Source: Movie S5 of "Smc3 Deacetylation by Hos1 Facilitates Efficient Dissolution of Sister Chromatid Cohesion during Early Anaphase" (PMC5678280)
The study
The authors use budding yeast to ask whether Hos1, which removes acetyl groups from the cohesin subunit Smc3 in anaphase, has any immediate role at that stage. They deplete Hos1 with an auxin-inducible degron and follow the chromosomes in living cells.

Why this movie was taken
To follow one chosen chromosome through anaphase in a Hos1-depleted (hos1-aid) cell. Cells were released from G1 arrest into medium with auxin (NAA) at 25°C. Green is TetR-GFP bound to tet operator arrays at three loci on chromosome XV (CEN, HIS3 and TEL), seen as small dots; each locus has two sister copies. Single panel; z sections deconvolved and projected to two dimensions. Frames are 4 s apart; 232 frames cover about 15 min. No clock or scale bar is visible in the frames supplied.

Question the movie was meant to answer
How do the labelled loci move during anaphase in this cell, and when does each sister pair part?

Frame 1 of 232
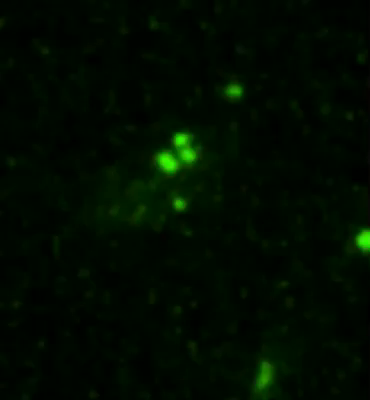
This is a budding yeast cell whose chromosome XV carries tet operator arrays at the centromere, at HIS3 on the arm and near the telomere, all bound by TetR-GFP. After replication each locus has two copies, held together by cohesin rings. Eco1 acetylates Smc3 in S phase, which stabilises those rings on DNA. At anaphase onset separase cleaves the Scc1 subunit, spindle microtubules pull the sister centromeres poleward, and the arms follow, telomere normally last. Hos1 then removes the acetyl groups. Here auxin depletes Hos1, so Smc3 should stay acetylated, and the movie asks whether the arms still part promptly once Scc1 is cut.

The sister centromeres are probably already well apart, so the cell is at or just past anaphase onset. Two dim foci flank three brighter clustered ones, roughly in line with them and about eleven focus-widths from each other. Even if each focus is only as wide as the microscope's resolution (about 0.25 µm), that is nearly 3 µm, the distance scored as anaphase with this same three-locus design [PMC2938479]. The cluster would then hold the four copies of HIS3 and TEL, with at least two overlapping in the brightest focus. The haze of unbound TetR-GFP marks the main nuclear mass beside the nearer dim focus; the other lies beyond it, probably in the bud. Because all loci share one label, these identities are guesses. The bright foci at the edge of the field belong to other cells.

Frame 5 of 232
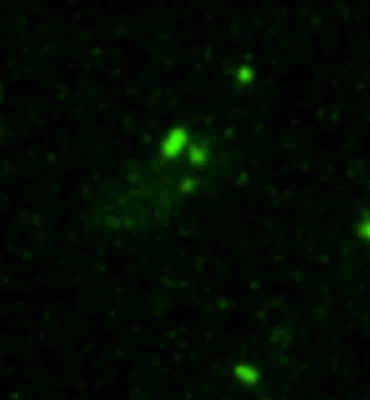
The chromosome is not being pulled further apart yet: over these 16 s the presumed sister centromeres keep the same separation, while both shift together by about one and a half focus-widths. The whole spindle has probably moved or tilted within the nucleus, as no elongation accompanies it.

The arm loci stay roughly where they were, so the nearer centromere ends closer to the cluster and the other one farther from it. That is not a recoil against cohesin, since the sisters did not approach each other. The three clustered foci merge into one mass by about 8 s, then one steps away, leaving an elongated bright focus that is probably two or more loci overlapping in the projection. Merging and reappearing this quickly fits thermally and ATP-driven chromatin motion on a tether, and cannot be read as sisters joining or separating. The state of Scc1 and Smc3 acetylation cannot be read from these dots, so Hos1 depletion is still untested here.

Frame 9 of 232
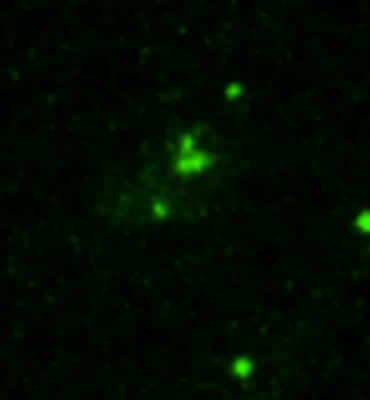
The spindle begins to lengthen: the presumed sister centromeres move apart by about 12%, perhaps the start of a sustained anaphase pull. The nearer one swings back away from the arm loci into the nuclear haze of unbound TetR-GFP, gaining most of that distance in the first 12 s, while its partner shifts the same way by less. So part of the nearer focus's movement is another shift of the whole spindle, and only the difference is elongation. A swing of metaphase breathing would look the same over so short a time.

The arm loci string out as a row, then at 12 s as an arc with four peaks, before bunching again by 16 s. With the two centromeres that makes six, the number expected if HIS3 and TEL sisters were both momentarily resolved. Since this lasts a single time point, and a dot moving during the z-stack could appear twice, it suggests chromatin loosening under tension without establishing arm separation. Prompt parting despite Hos1 depletion remains undecided.

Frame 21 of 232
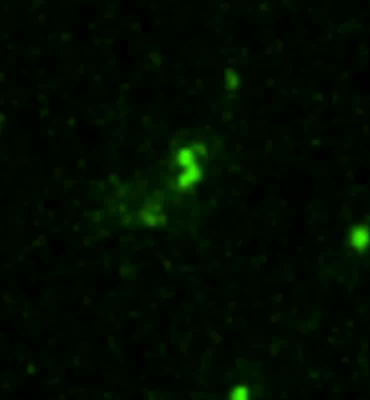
The spindle keeps elongating while the arm loci stay bunched: over these 48 s the presumed sister centromeres separate by about another 15% and do not recoil, which favours sustained spindle pull over metaphase breathing. The two are similarly dim and keep the cluster between them, and at one stage the cluster briefly extends toward the farther one. The cluster therefore probably holds HIS3 and TEL, trailing in early anaphase.

The cluster collapses to one compact mass after about 24 s, then opens into a bent chain with perhaps four peaks, as two arm-locus pairs could give. But such a pattern has already appeared once and folded away, so a fleeting extra dot is poor evidence of lasting separation. No arm copy has yet travelled poleward, and any effect of Hos1 depletion remains unresolved.

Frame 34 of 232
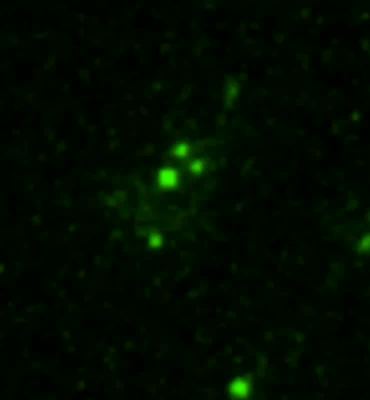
The pair I take to be sister centromeres stays apart under what is probably steady spindle tension, while the arm loci remain between them. These outer foci gain a little distance in the first 8 s or so, then hover around a roughly constant separation. A plateau without recoil over 52 s argues further against breathing, but poleward movement has slowed or paused.

The cluster shrinks to one mass at about 16 s, then stretches along the inter-centromere line into two foci of similar brightness, farthest apart near 36 s. This fits centromeres transmitting pull into the arms, but either two unsplit loci or parted sisters could give it. The extension is not kept: the cluster ends as one bright focus and two dimmer neighbours, perhaps one locus with joined sisters and another with sisters resolved. The dimmer two lie mostly across the presumed spindle axis, and a similar trio appeared at the start, so this is not yet lasting arm separation. Whether Hos1 loss delays parting remains open.

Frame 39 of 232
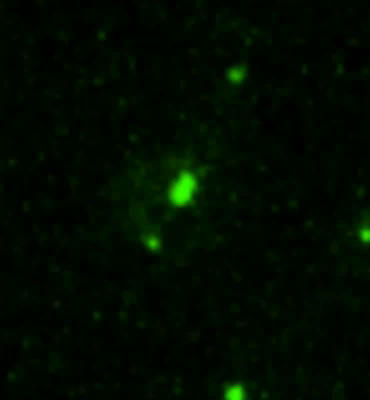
The presumed sister centromeres move apart again: the farther one, which lies beyond the main nuclear mass and is probably in the bud, advances outward, mostly in the first 8 s, while the other hovers. Their separation grows by roughly a tenth, so the earlier plateau was probably a pause in spindle elongation. At one time point a faint trail of unbound TetR-GFP reaches from the cluster toward the advancing focus. It is probably nucleus being drawn out through the bud neck, which places both foci in one cell.

The arm loci do not follow. The trio persists for 8 s, its two dimmer members closing and reopening beside the steady bright focus. This strengthens the reading of one locus with parted sisters and another still joined, though two different loci remain possible. All then overlap in one elongated mass, nearer the hovering centromere. This is more likely tethered chromatin coiling and jostling than sisters rejoining. Lasting arm separation, and so any delay from Hos1 loss, is not yet shown.

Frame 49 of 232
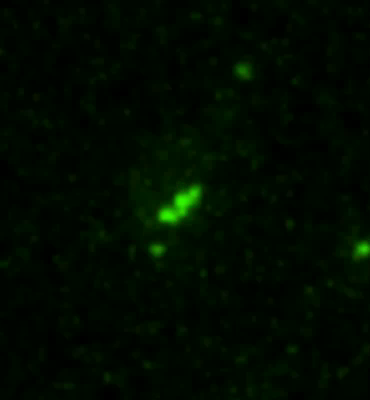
The arm loci stretch out along the presumed spindle axis, and this is the strongest sign so far that sisters are loosening within the cluster. The trio reappears by 8 s, one bright focus with two dimmer neighbours that open widest at about 20 s. That recurrence supports one locus with parted sisters beside another whose sisters are still together. All then collapse into a compact mass before extending into a chain of three or perhaps four peaks. The single dominant focus is gone, so the second locus may be splitting too, but one time point cannot show it.

The chain's leading end comes markedly closer to the hovering centromere, as expected if the pull is reaching the arm. Meanwhile the presumed centromeres separate by only about 5%, so spindle elongation is slow; the far one also dims for a moment, probably by leaving focus. No arm copies are clearly following opposite centromeres yet, so whether Hos1 loss delays parting remains open.

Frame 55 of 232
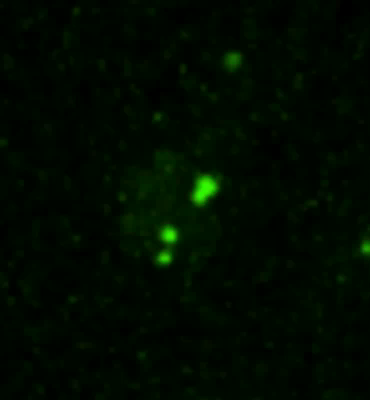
One arm locus appears to part now: a single focus leaves the cluster toward the nearer presumed centromere and does not return. It is clear of the cluster by about 8 s, most of the gap opens by about 12 s, and it stays open to 24 s, unlike the earlier brief splittings. The focus is probably one copy of HIS3, the locus closer to the centromere, with its sister in the two-lobed mass left behind along with TEL. The mass shifts the other way, as stretched chromatin might when its last cohesin links there give way. An unsplit locus moving as a unit is less likely but not excluded.

The presumed centromeres separate by only about 7%, so chromatin recoil probably adds to spindle pull.

This parting comes at least 3 min 20 s after the centromeres, which were already apart when filming began. Some lag is normal: residual cohesion holds arms together in early anaphase even with Hos1 present [PMC2938479]. The lag alone therefore does not show that Smc3 acetylation slowed it.

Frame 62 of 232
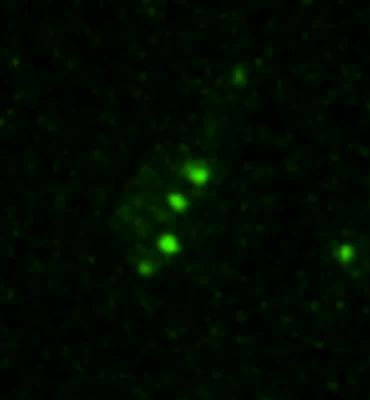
A second arm focus now pulls out of the trailing mass, so sister separation may have travelled down the arm to TEL. The smaller lobe opens briefly at 4 s and closes again, but by 20 s it stands clear and stays apart for the remaining 8 s, lying between the mass and the locus that parted first. The order centromere, HIS3, TEL, then the other sister's loci fits a chromosome unzipping behind its centromeres. The remaining mass is the brightest, and its brief two-lobed shape and final shoulder suggest it holds the other HIS3 and TEL copies. TEL with its sisters still joined is an alternative for the middle focus, though its dimness argues against it.

The first parting holds, and its gap grows by roughly a fifth, while the presumed centromeres barely separate. Recoil of the arms probably contributes more than spindle elongation. If this opening lasts, TEL follows HIS3 by only about 36 s, but 8 s is too short to call it lasting. Even with Hos1 depleted, residual cohesion has not blocked unzipping once it began.

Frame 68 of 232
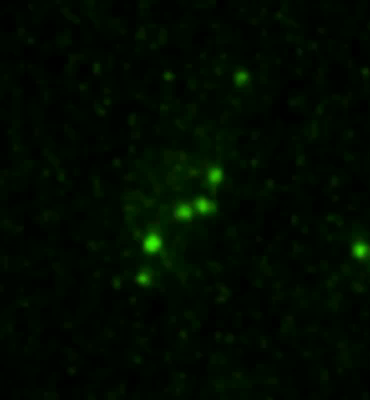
All three sister pairs now appear resolved. The bright trailing mass splits by about 12 s, and its parts stay distinct to 24 s, giving six foci in a row: centromere, arm locus, two close inner foci, arm locus, centromere. That is the count expected for two copies of CEN, HIS3 and TEL, and it supports the centromere assignments. The inner two are probably TEL sisters, the last to part, and the foci flanking them HIS3. The mass dims as it splits, as two overlapping arrays would.

The middle focus falls back toward the mass at 4–8 s before reopening, so the TEL sisters can still draw together after parting. The HIS3 copies spread by roughly a quarter while the centromeres gain only about 5%, again suggesting arm recoil. The TEL copies end less than two focus-widths apart, so a residual link is possible, but Hos1 depletion has not stopped the arms from opening.

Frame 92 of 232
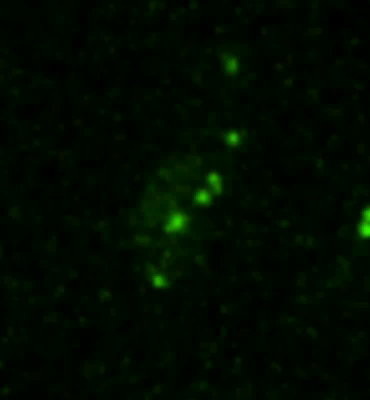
The sister arms are being drawn toward opposite poles while their distal ends hang back. One presumed HIS3 copy, bound for the bud-side pole, closes about a third of the distance to its centromere, mainly between 32 and 64 s, and largely keeps that gain. The centromeres separate by only a few percent, so recoil of stretched chromatin probably drives this more than spindle elongation.

The other HIS3 copy swings in to its centromere by 64 s, leaving a long gap to the dim inner focus, then springs back toward the inner pair by 96 s. The presumed TEL copies meanwhile stay close, lying nearer the first HIS3. A residual cohesin link or DNA entanglement near TEL could explain this, but so could elastic, undirected chromatin motion.

The inner foci overlap at about 24–32 s, open to roughly three focus-widths by 48 s, and blur together once more at 88 s before ending distinct. TEL parting is thus repeatedly reversed here, and whether that reflects Hos1 depletion cannot be told from this cell alone.

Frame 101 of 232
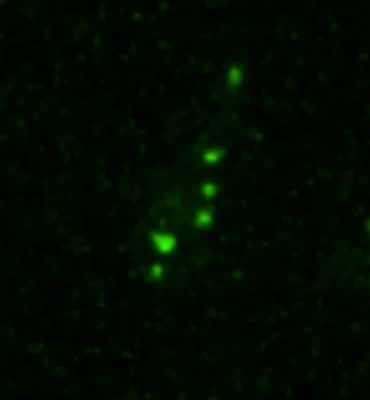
The TEL copies are no longer held nearly touching: they roughly double their spacing within 4 s, close up again by about 20 s, then reopen and stay distinct to 36 s, ending about a third farther apart than at the start. That weakens the idea of a short, tight link near TEL, though a longer, compliant cohesin or DNA tether could still allow such excursions. Neither copy yet makes sustained poleward progress.

The brighter HIS3 copy comes back to less than half its starting distance from its centromere, with the largest step in the last 4 s. The opposite HIS3 copy drops away from its own centromere, then partly recovers, so all the arm loci shift the same way. Chromatin still connecting the sisters could transmit such a pull, but movement within the nucleus would look similar.

The presumed centromeres end about 8% closer, mainly in the last 8 s; spindle tilt or brief recoil could explain this. No steady elongation accompanies these movements, and a Hos1-specific lag remains unproven.

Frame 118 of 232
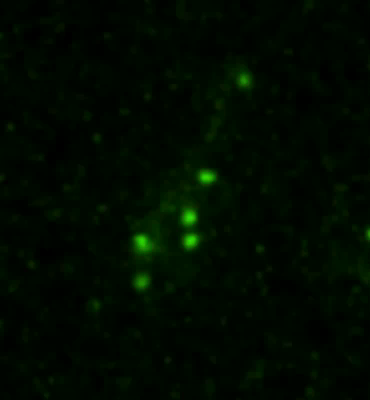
The arm loci keep hanging back while the presumed centromeres regain the separation they had just lost. These widen by about 8%, over half of it by about 28 s and the rest by 44 s, then plateau, so the earlier shortening was a fluctuation in spindle length or tilt.

Both HIS3 copies end farther from their own centromeres, the mother-side one by about half and the bud-side one by about a fifth, so the chromatin between is probably stretching or uncoiling.

The TEL sisters are clearly mobile. The one nearer the shorter arm swings alongside its HIS3, taking the TEL spacing to over 1.5 times its start by 24 s. The pair has closed up again by 56 s, ending slightly nearer than it began. Both copies finish displaced toward the mother-side pole, so one is moving away from its own centromere. A compliant link between sisters could do this, as could bulk movement of chromatin in the larger nuclear lobe. Every sister pair stays resolved despite Hos1 depletion, but TEL segregation remains incomplete.

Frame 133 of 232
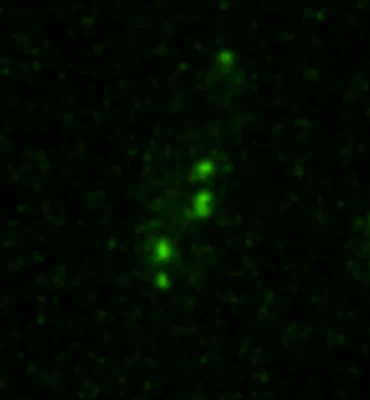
The TEL sisters are behaving as though something still couples them. The copy nearer the shorter arm works its way toward its own HIS3, roughly halving that gap by 40 s, and the pair opens to about 1.5 times its starting spacing at 4 s and again at 12 and 24–28 s. It draws back by 36 s, and the two TEL foci overlap at 44 s and again at 52 s, reopening briefly between, before they end touching. Both have then shifted toward the far, bud-side centromere, so one copy has retreated from its own pole. A residual cohesin or DNA link, stretched and recoiling, would fit, but a chance overlap in the projection cannot be excluded.

The HIS3 copies stay well apart. The one on the shorter arm first drops back, then rebounds to about four-fifths of its starting distance from its centromere as TEL retreats, perhaps because slack is redistributing. The presumed centromeres barely separate, while their axis swings by about 10°, much of it late, suggesting spindle reorientation rather than elongation. Complete TEL segregation is still lacking, and its dependence on Hos1 remains untested.

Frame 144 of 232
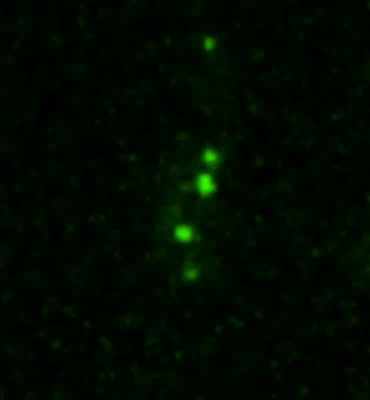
The TEL sisters open and are drawn back together again, strengthening the case that something elastic still couples them. By 8 s they are two clear foci, with the shorter-arm copy reaching toward its own HIS3. They overlap at 12 s, reopen less widely, then close, and from 28 s they are one bright body, at times two-lobed and still lobed at the end. Staying this close for about 16 s makes a chance overlap less likely, though it is not excluded. Leftover acetylated cohesin or DNA catenation could hold them. The light signal cannot tell these apart.

The shorter-arm HIS3 swings between being well away from its centromere at 16 s and close again by 24 s, ending about a third farther off than it began. The HIS3 copies finish roughly a tenth closer together. Centromere separation is unchanged while their axis turns another 10° or so, in steps, so the spindle is pivoting without elongating and adds little force to pull the telomeres apart.

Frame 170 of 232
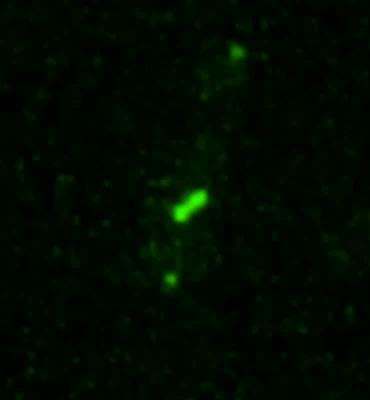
The sister arms are pulled back together while the centromeres stay apart, the reverse of normal anaphase progress. The fused TEL body opens by 8 s and is gone by 16 s: the arm loci form two groups, probably each TEL beside its own HIS3, and each group resolves briefly into two foci (both do at 36 s). So TEL's earlier closure was not a tight, permanent link.

From then on the groups approach each other, and by 104 s they form one two-lobed rod. The outermost arm copies are now less than half as far apart as at the start, and both lie farther from their centromeres. On each side HIS3 and TEL stay close while the chromatin between CEN and HIS3 stretches, so whatever holds the arms back need not sit at TEL. A compliant link, from residual acetylated cohesin or DNA catenation, could cause this, but coiling or crowding in the nucleus could too, and mixing makes HIS3 and TEL identities insecure.

The spindle axis turns about 12°, all within 36 s, while centromere separation grows only a few percent. The wild-type cell filmed the same way also lets its two arm groups draw nearly this close for a few time points, so approach alone is not a mark of Hos1 loss.

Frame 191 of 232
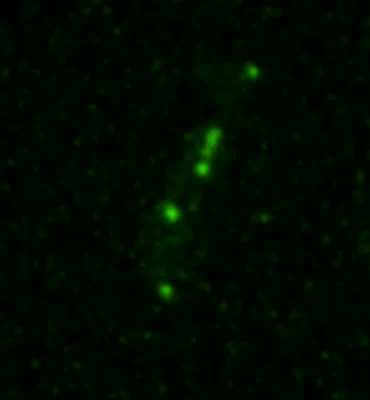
The sister arms open out again after their recoil, with no spindle elongation to explain it. For about 56 s the arm loci only reshuffle: one or two foci step toward the bud-side pole, then fold back into a two-lobed body, and for one time point at 60 s they are almost a single mass. By 68 s they lie in a row of four or more along the spindle axis, and by 76 s a wide gap divides one focus from a chain of two or three, and holds to 84 s. The arm loci now span three to four times their starting distance, while centromere separation is unchanged and the axis turns only about 5°.

The leading end of the chain has halved its distance to its centromere, so the stretched chromatin there has probably contracted. The opposite side makes no such gain. The lone focus could be one HIS3, with its own TEL still beside the sister TEL in the chain, or HIS3 and TEL overlapping, which would mean the telomeres have parted. The rejoining was therefore reversible, as expected of a compliant link or chromatin coiling. A gap held for so few time points cannot establish lasting release, or a role for Hos1.

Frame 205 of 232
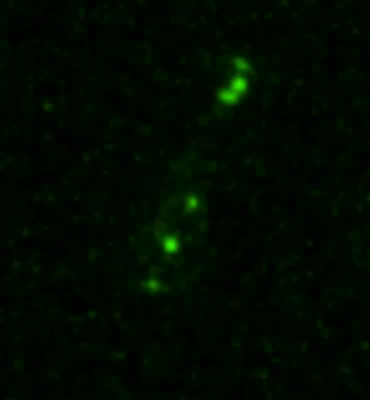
The last connection between the sister arms appears to give way, and each copy of chromosome XV gathers on its own side. The two poleward foci of the chain, probably HIS3 and TEL of the bud-bound sister, jump toward the bud-side centromere together by 20 s, mostly within 8 s, leaving the third with the lone focus. This settles the last note's choice: the chain was one HIS3 and TEL plus the sister TEL, so the telomeres lay side by side and had not segregated then. The TEL gap keeps widening, then levels off by 48 s at nearly half the distance between the centromeres.

Each side ends as an ordered trio: CEN, HIS3, TEL. Centromere separation is unchanged, so the stretched arms probably recoiled once a residual link was lost, which favours a real tether over chance crowding. Cleavage or release of acetylated cohesin, or decatenation by topoisomerase II, could have freed it.

TEL's lasting parting thus follows HIS3's first parting by nearly 10 min, and the bud-bound HIS3 itself reaches its pole only now, about 13 min into the movie. In the wild-type cell filmed the same way, starting from a similar centromere separation, that HIS3 reaches its pole at about 6 min. One cell of each fits slower arm release after Hos1 loss without proving it.

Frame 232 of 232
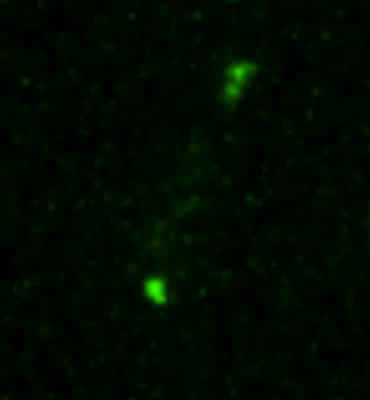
The sister arms finish segregating, each contracting toward its own centromere now that nothing seems to join them. On the mother side, TEL closes most of the distance to its HIS3 within 8 s and overlaps it by 12 s. The two reopen modestly, then travel poleward together, mostly after 72 s, and end in one bright body at the centromere. The TEL gap nearly doubles, while centromere separation is unchanged, so recoil and compaction of stretched chromatin probably do most of the work.

On the bud side, one focus, probably TEL, swings out between 36 and 56 s, stays out to about 88 s, then rejoins its group. The opposite arm does not follow, which supports loss of the link.

The pairs thus parted in the order CEN, HIS3, TEL. Hos1 depletion did not prevent complete segregation of these loci. The drawn-out arm release fits persistent Smc3 acetylation hindering cohesin removal, and it was slower than in the companion wild-type cell, but acetylation was not seen here and one cell of each cannot prove a delay.

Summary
In anaphase, separase cuts cohesin's Scc1 subunit, kinetochore microtubules pull the sister centromeres apart, and the arms follow. Here one chromosome XV did so stepwise with Hos1 depleted. The identity of each locus is inferred from order and movement. The haze of unbound TetR-GFP puts one centromere in the larger nuclear mass, probably the mother's, and the other past a narrow neck, probably in the bud.

- Start to about 4.5 min: The presumed centromeres were already apart in the first frame. Their separation grew about 1.8-fold, then nearly stopped.
- About 3 min 20 s: The first HIS3 copy left the cluster toward the mother-side pole; the distal arms stayed in the middle.
- About 4 min to 13 min: The TEL sisters resolved but kept drawing together, touching or fused near 9 min. From about 9 min 40 s each TEL mostly lay beside its own HIS3, yet both groups recoiled inward, almost merging near 11 and 12 min.
- About 13 min: The last connection appeared to give way. HIS3 and TEL of the bud-bound sister jumped toward their pole together, and the mother-side arm contracted later, leaving two separate groups by 15 min 24 s.

Because centromere separation changed little after 4.5 min, recoil of stretched chromatin probably did most of the late work. Such stretching against residual cohesion, then condensin-dependent recoil, is known from cells with Hos1 intact [PMC2938479].

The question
The movie answers most of it. The loci part in the order CEN, HIS3, TEL.

- CEN: separate from frame 1, so its parting was missed; the pair spreads through frames 39 and 68.
- HIS3: sisters part around frames 51–55 (about 3 min 20 s). The bud-bound copy nears its pole around frames 83–92, slips back, and arrives only at frames 195–198 (about 13 min).
- TEL: first resolves around frames 60–65 (frame 68 shows six foci), but is rejoined by frame 144. Lasting separation comes at frames 195–196 (about 13 min), nearly 10 min after HIS3 first parts, and frame 232 shows the outcome.

One shared label leaves HIS3 and TEL uncertain where foci merge. The companion wild-type cell starts with a similar centromere separation relative to focus size. Its bud-bound HIS3 reaches the pole at about 6 min and TEL at about 9 min; its arm groups last crowd together before 5 min. The Hos1-depleted cell is slower at both loci, matching the authors' legend, but one cell of each is only an illustration.

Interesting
1. The sister arms part and return repeatedly. This suggests a compliant tether of uncleaved or cleaved-but-retained cohesin, or DNA catenation. The wild-type cell also does it, but stops earlier, so what may differ is how long it lasts. Late on, stretch is mainly between CEN and HIS3 while HIS3 and TEL stay close, so the hold need not be at TEL. Vigorous back-and-forth motion of HIS3 is also known from topoisomerase II mutants [PMC2938479]. I am moderately sure of the coupling and unsure of its nature. Test: induce TEV cleavage of engineered Scc1 or Smc3, or inactivate topoisomerase II, and measure reclosure; a non-acetylatable Smc3 needs care because it weakens cohesion.

2. The two sister arms stretch unequally. At frames 68 and 144 the bud-side CEN–HIS3 gap is nearly three times the other. The wild-type cell shows a similar asymmetry, so it is probably the geometry of pulling one sister out of the mother nucleus through the bud neck, not a Hos1 effect. I am fairly sure of the asymmetry in projection, less of its cause. Test: image in 3D with spindle-pole and bud-neck markers.

3. Centromere separation plateaus before the arms release, and does not grow afterwards. Tilt could hide elongation, but the tether alone seems unlikely to be limiting. I am moderately sure of the plateau. Test: track spindle poles in 3D and cut the spindle by laser; arm contraction should continue if it is recoil.

